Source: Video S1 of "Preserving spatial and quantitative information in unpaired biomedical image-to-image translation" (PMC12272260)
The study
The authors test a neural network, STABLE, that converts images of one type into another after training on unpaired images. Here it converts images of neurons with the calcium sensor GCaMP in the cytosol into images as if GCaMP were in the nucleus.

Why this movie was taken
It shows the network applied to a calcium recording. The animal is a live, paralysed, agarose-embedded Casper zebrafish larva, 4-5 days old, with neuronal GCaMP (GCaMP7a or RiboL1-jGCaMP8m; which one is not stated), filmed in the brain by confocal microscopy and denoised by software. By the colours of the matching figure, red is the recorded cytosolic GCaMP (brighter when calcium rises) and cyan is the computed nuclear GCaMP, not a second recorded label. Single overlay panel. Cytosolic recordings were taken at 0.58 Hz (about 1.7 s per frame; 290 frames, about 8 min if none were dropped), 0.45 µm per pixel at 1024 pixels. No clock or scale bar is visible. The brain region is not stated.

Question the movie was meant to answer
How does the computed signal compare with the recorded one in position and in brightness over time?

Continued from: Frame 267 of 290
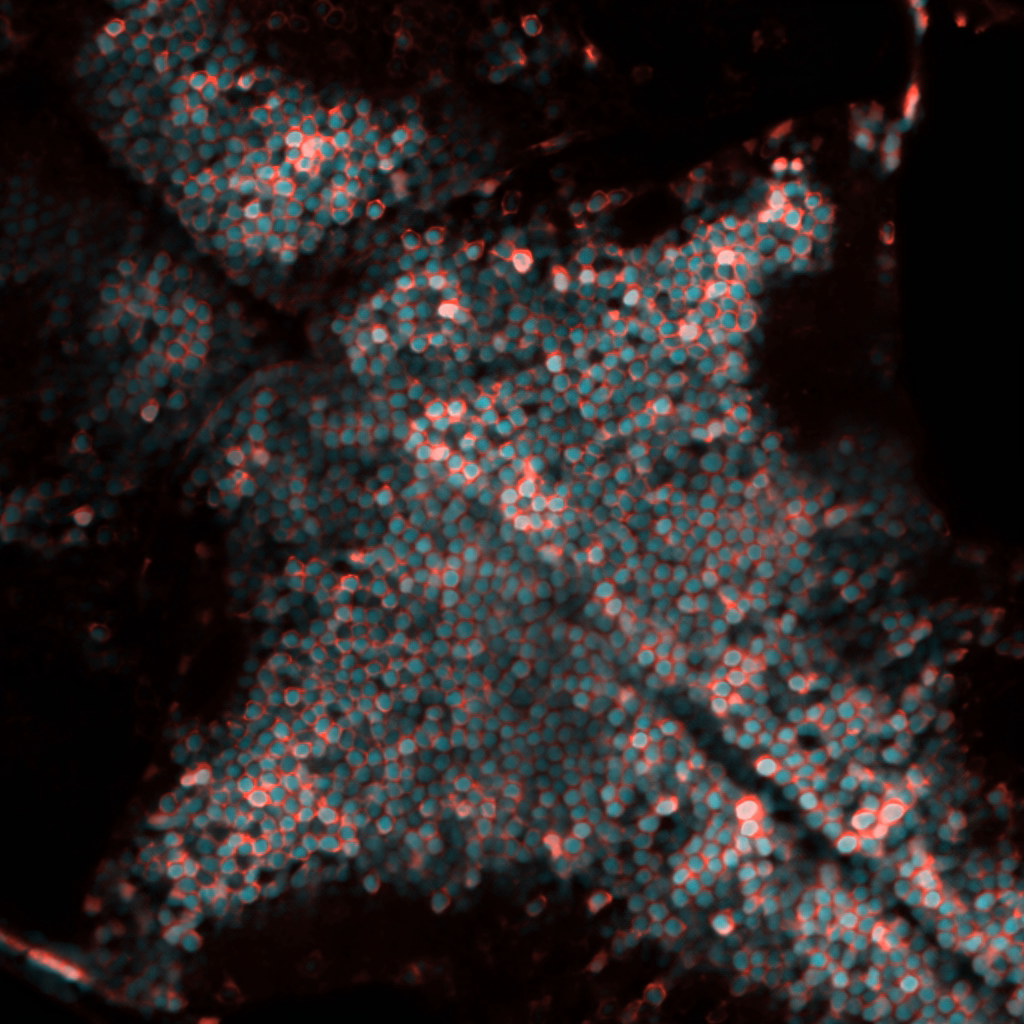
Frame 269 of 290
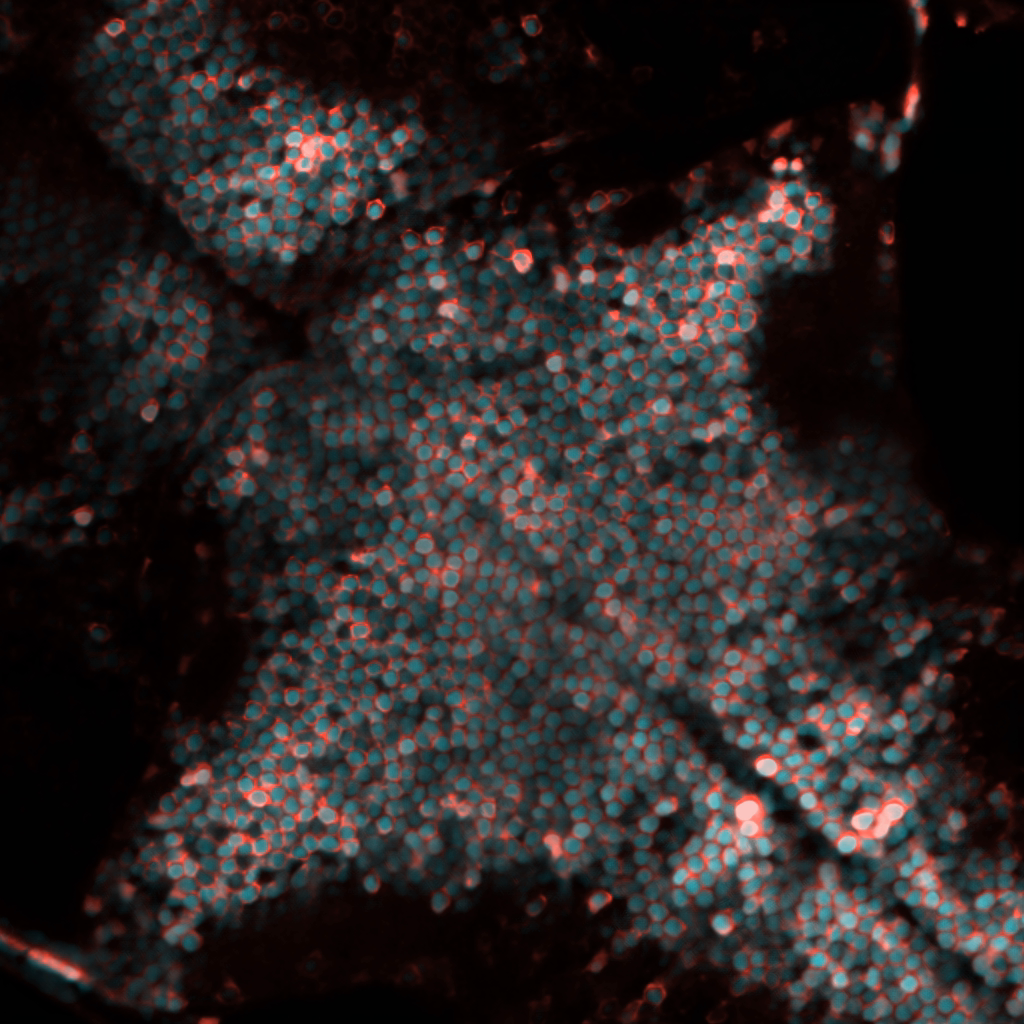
The one-sided burst ends within about 5 s of its peak, and the brain returns to sparse firing. GCaMP rims at the front of the central field and in the midline cluster fall together, losing half their remaining rise by about 460 s and standing only slightly above rest by 462 s. The matching decline suggests their shared drive has stopped and pumps are clearing calcium at a similar rate. The forward soma that started one step later stays bright past 460 s before dimming, as expected if it started or stopped firing later. In the opposite half, one soma brightens by 460 s and stays raised, following its own schedule.

The persistently bright cells beside the cleft rebound together by 460 s, after staying dim for two samples, and nearby midline cells merge again into the diffuse strip. Their dimming lasted as long as the burst was strongest, which fits release from inhibition; a brief local depth shift from attempted movement remains possible.

Computed nuclei dim with the rims across the front group and brighten again in the cleft cells, where both signals merge.

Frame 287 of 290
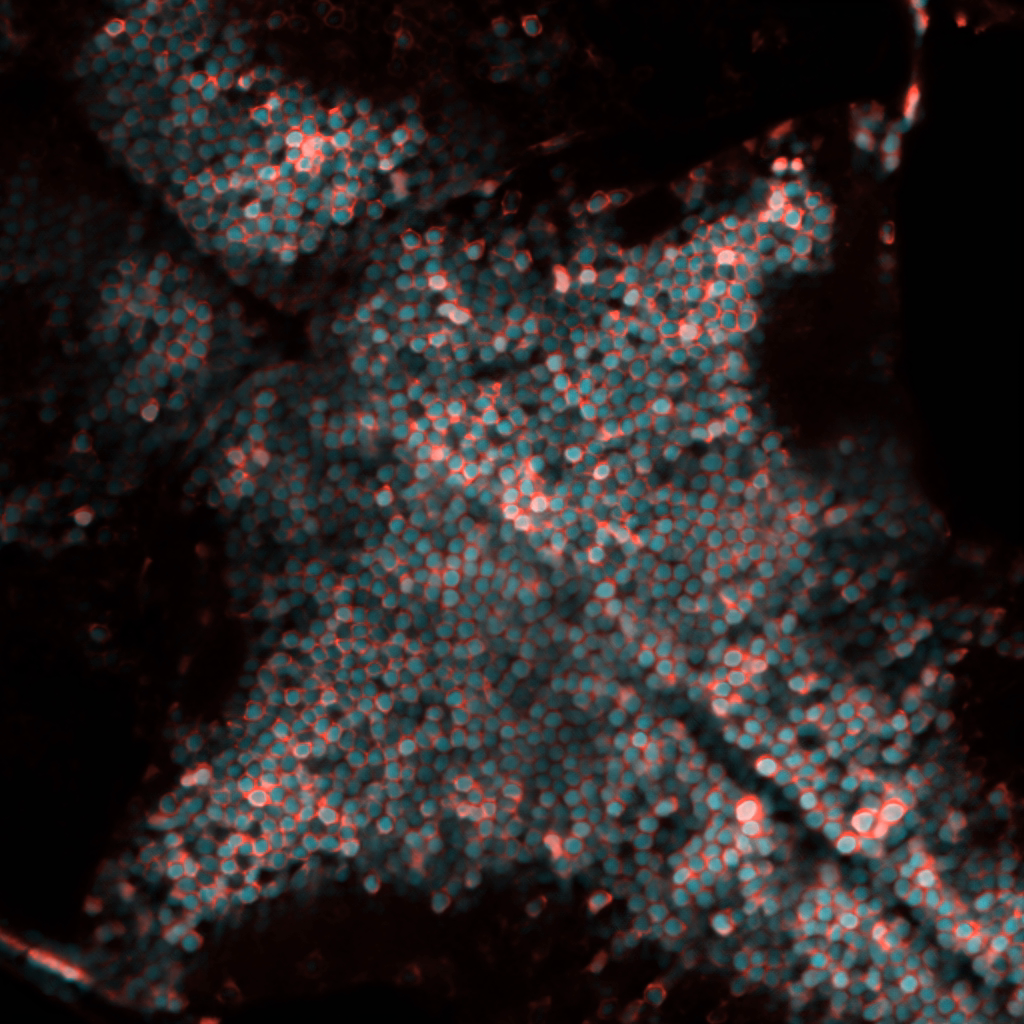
The brain stays mostly quiet for about 15 s, with only local activity, and then a third burst strikes the midline cluster's half. At about 472 s one soma in the lateral-edge group brightens, and in the same step a few somata of the cluster rise to about a third of burst strength, so the two groups may share some input. At about 478 s a wider patch of the lateral-edge group flashes with the cluster near rest, and is dim by the next step, so that group can also fire without it. At about 493 s the cluster brightens with cells at the front of the central field and a few farther back beside the cleft. About 31% of the neurons in this half respond, against 3% in the opposite half, as in the bursts at 81 and 457 s, which supports recurrent shared drive.

The persistently bright cells beside the cleft dim by a sixth to a fifth at 478 and 493 s and recover between. Repeated pairing makes coincidence unlikely, but at 478 s there is only a local flash, so the depth of dimming does not follow the size of the visible activity. Inhibition and a local depth shift both remain open.

Computed nuclei brighten within many of the cluster's rims. In the lateral flash they brighten clearly as well, though nuclear boundaries are obscured where the cytosolic signal is strongest.

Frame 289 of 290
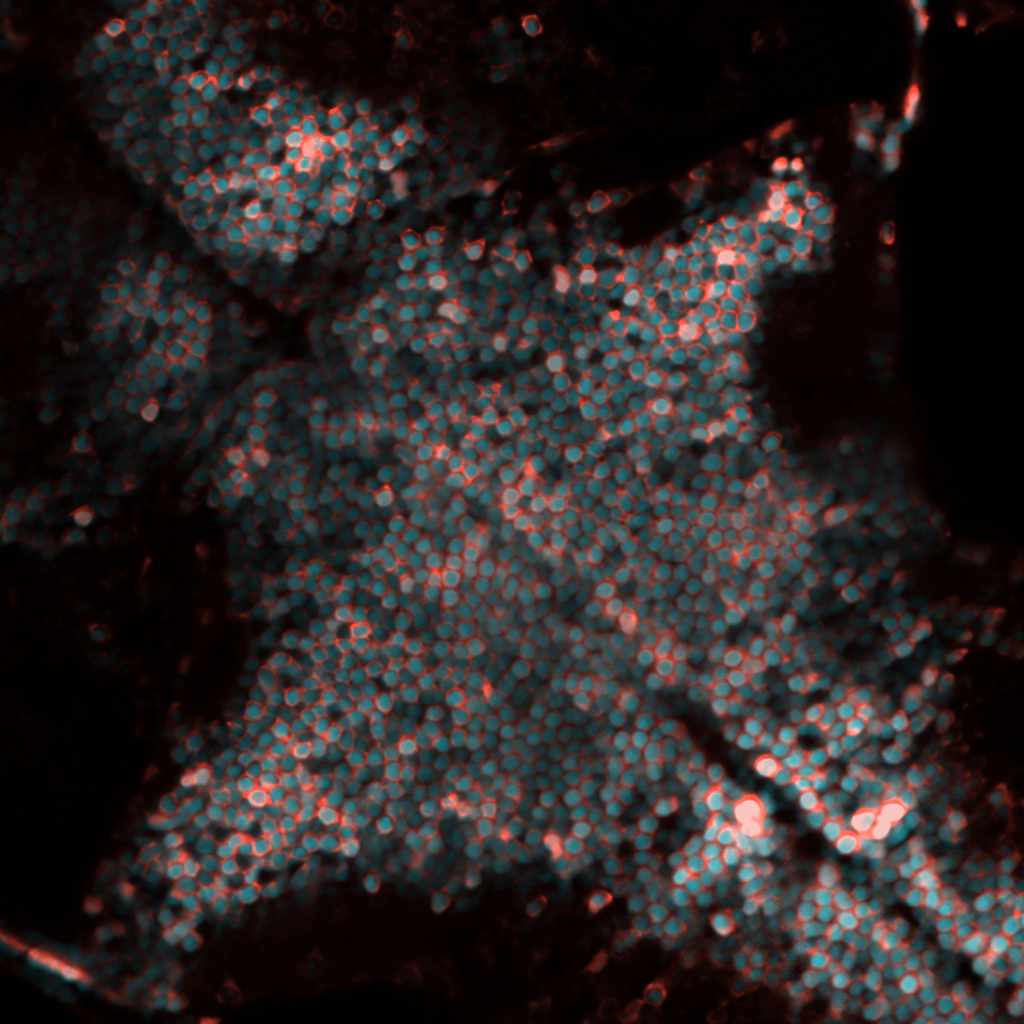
The one-sided burst ends within about 3 s, much as the previous one did, as shared drive stops and pumps clear calcium. GCaMP rims in the small group beside the front of the cleft drop by about 495 s, while the midline cluster fades more gradually and is only weakly raised at 497 s. Two bright forward neurons on that side also dim by then. Other cells start independently: a soma near the midline behind the cluster brightens across both steps, and a soma in the opposite half that has fired before lights up by 497 s.

The persistently bright cells beside the cleft rebound within one step, before the cluster has finished fading, and a second soma stands out beside one of them. This would fit tonic firing resuming as inhibition lifts; a brief local depth shift is not excluded.

Computed nuclei dim with the cluster's rims yet remain distinct. A tiny flash in the opposite half is almost purely cytosolic, probably a neurite or grazed soma, so the network gives it no clear nucleus.

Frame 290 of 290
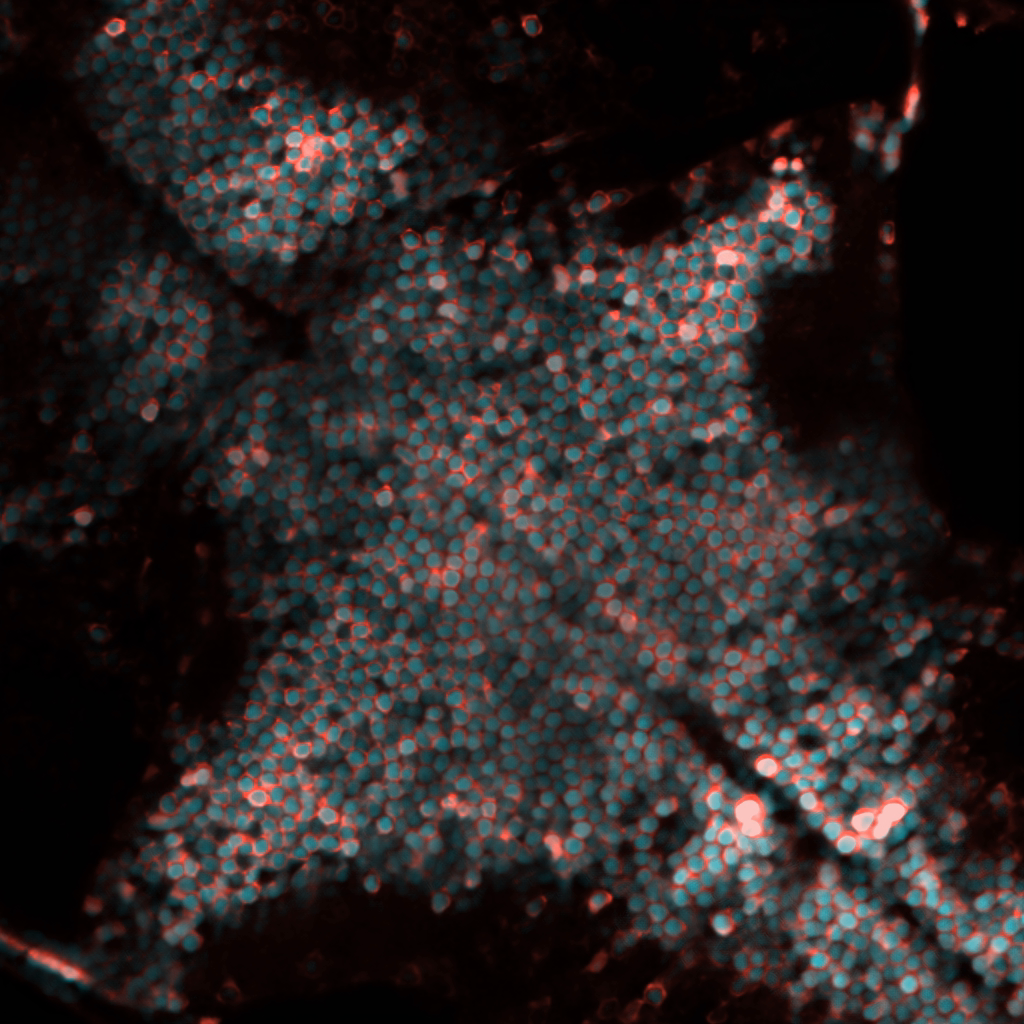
The burst finishes decaying in the last step, and the recording ends with the brain in its usual sparse firing. The midline cluster's GCaMP rims are back almost to rest, about 5 s after the peak, with one habitually bright soma still slightly raised. In the opposite half, the soma that lit up by 497 s has begun to dim but is still above rest, and the tiny cytosolic flash has faded after about two samples, consistent with a brief transient. Meanwhile, a soma far forward brightens, one toward the lateral tip rises further, and an elongated patch at the midline, probably a neurite or grazed soma, becomes brighter. The persistently bright cells beside the cleft hold steady.

Computed nuclei dim with the cluster's rims and keep their positions, but the elongated patch again gains no clear nucleus. Over the movie, computed nuclei stay in place to within a fraction of a micrometre and rise and fall with their rims in the same frame, by a smaller fraction. The match is least clear where rims are missing or signals merge. Because it follows cytosolic calcium, the conversion cannot reveal true nuclear kinetics.

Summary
In this live larval zebrafish brain, firing admits calcium, GCaMP brightens, and clearance dims it again. Most neurons showed a dim cytosolic rim around a computed nucleus and fired on separate schedules. Six bursts interrupted them, each confined largely to one half of the central field. At about 3, 286 and 374 s the half opposite the midline cluster fired (20 to 38% of its neurons, against 3% in the other half). At about 81, 457 and 493 s the cluster's half fired (31 to 55%, against 3 to 8%). Groups beside the cleft often joined, sometimes on both sides. Each burst began within one or two sampling steps and was largely over in about 5 s. Shared synaptic drive is the likely cause. Between bursts the cluster rose more weakly and at uneven intervals, most clearly near 114, 166, 231 and 293 s, with no steady rhythm. The persistently bright cells beside the cleft dimmed during several bursts and recovered. By 498 s firing was sparse again.

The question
The movie answers this well for cytosolic activity. In position, computed nuclei sit inside the cytosolic rims of most neurons and stay there: their centres typically move about 0.1 pixel (0.04 µm) from frame to frame, even in cells that burst. In brightness, among about 480 clearly active cells, the computed nucleus follows its own rim (median correlation 0.67, against 0.13 for a mismatched rim). In 98% of them the match is best with no lag at 1.7 s per frame. The fractional rise at the peak is smaller, typically about 0.6 of the rim's, although display scaling may contribute. The match holds at burst onset (frame 48), through decay (54), and during opposite changes in different cells (218 and 221). Agreement is weakest in small cytosolic flashes (85, 288 to 290) and in the brightest somata, where signals merge. Where a bright patch has no dark nuclear centre, the network can draw an elongated nucleus (50). Without a recorded nuclear label, the overlay cannot test true nuclear position or kinetics.

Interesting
1. Each half of the central field bursts without the other, three times each, in the order opposite, cluster, opposite, opposite, cluster, cluster. In other larval zebrafish, left and right anterior hindbrain populations are active in antiphase, bias turning, and may inhibit each other (PMC4841782, PMC10171858). This could be similar, but the region is unstated. I am confident of the sidedness, not of the identity or of mutual inhibition: the quiet half did not fall measurably below rest. Test: longer recordings with fictive swimming.

2. Bright cells beside the cleft dim as bursts occur on either side (most clearly at 374, 457 and 493 s, also at 286 s, and with a local flash at 478 s). About 20 cells repeat this, falling 11 to 23% on average. They do not move sideways, the cleft keeps its width and neighbours brighten, which fits tonic cells being inhibited. A local depth shift is not excluded, and the brightest somata saturate the display, so the true fall may be larger. Test: a calcium-insensitive reference label and volumetric imaging.

3. The lateral-edge group sometimes fires without the midline cluster (145, 236 and 478 s) and sometimes close to it (85, 112 and 472 s), so it probably has partly separate input. Its computed nuclei brighten in the large flashes (85 and 478 s) but barely at 145 s, so some flashes may be neurites. Test: sparse labelling and targeted photostimulation.

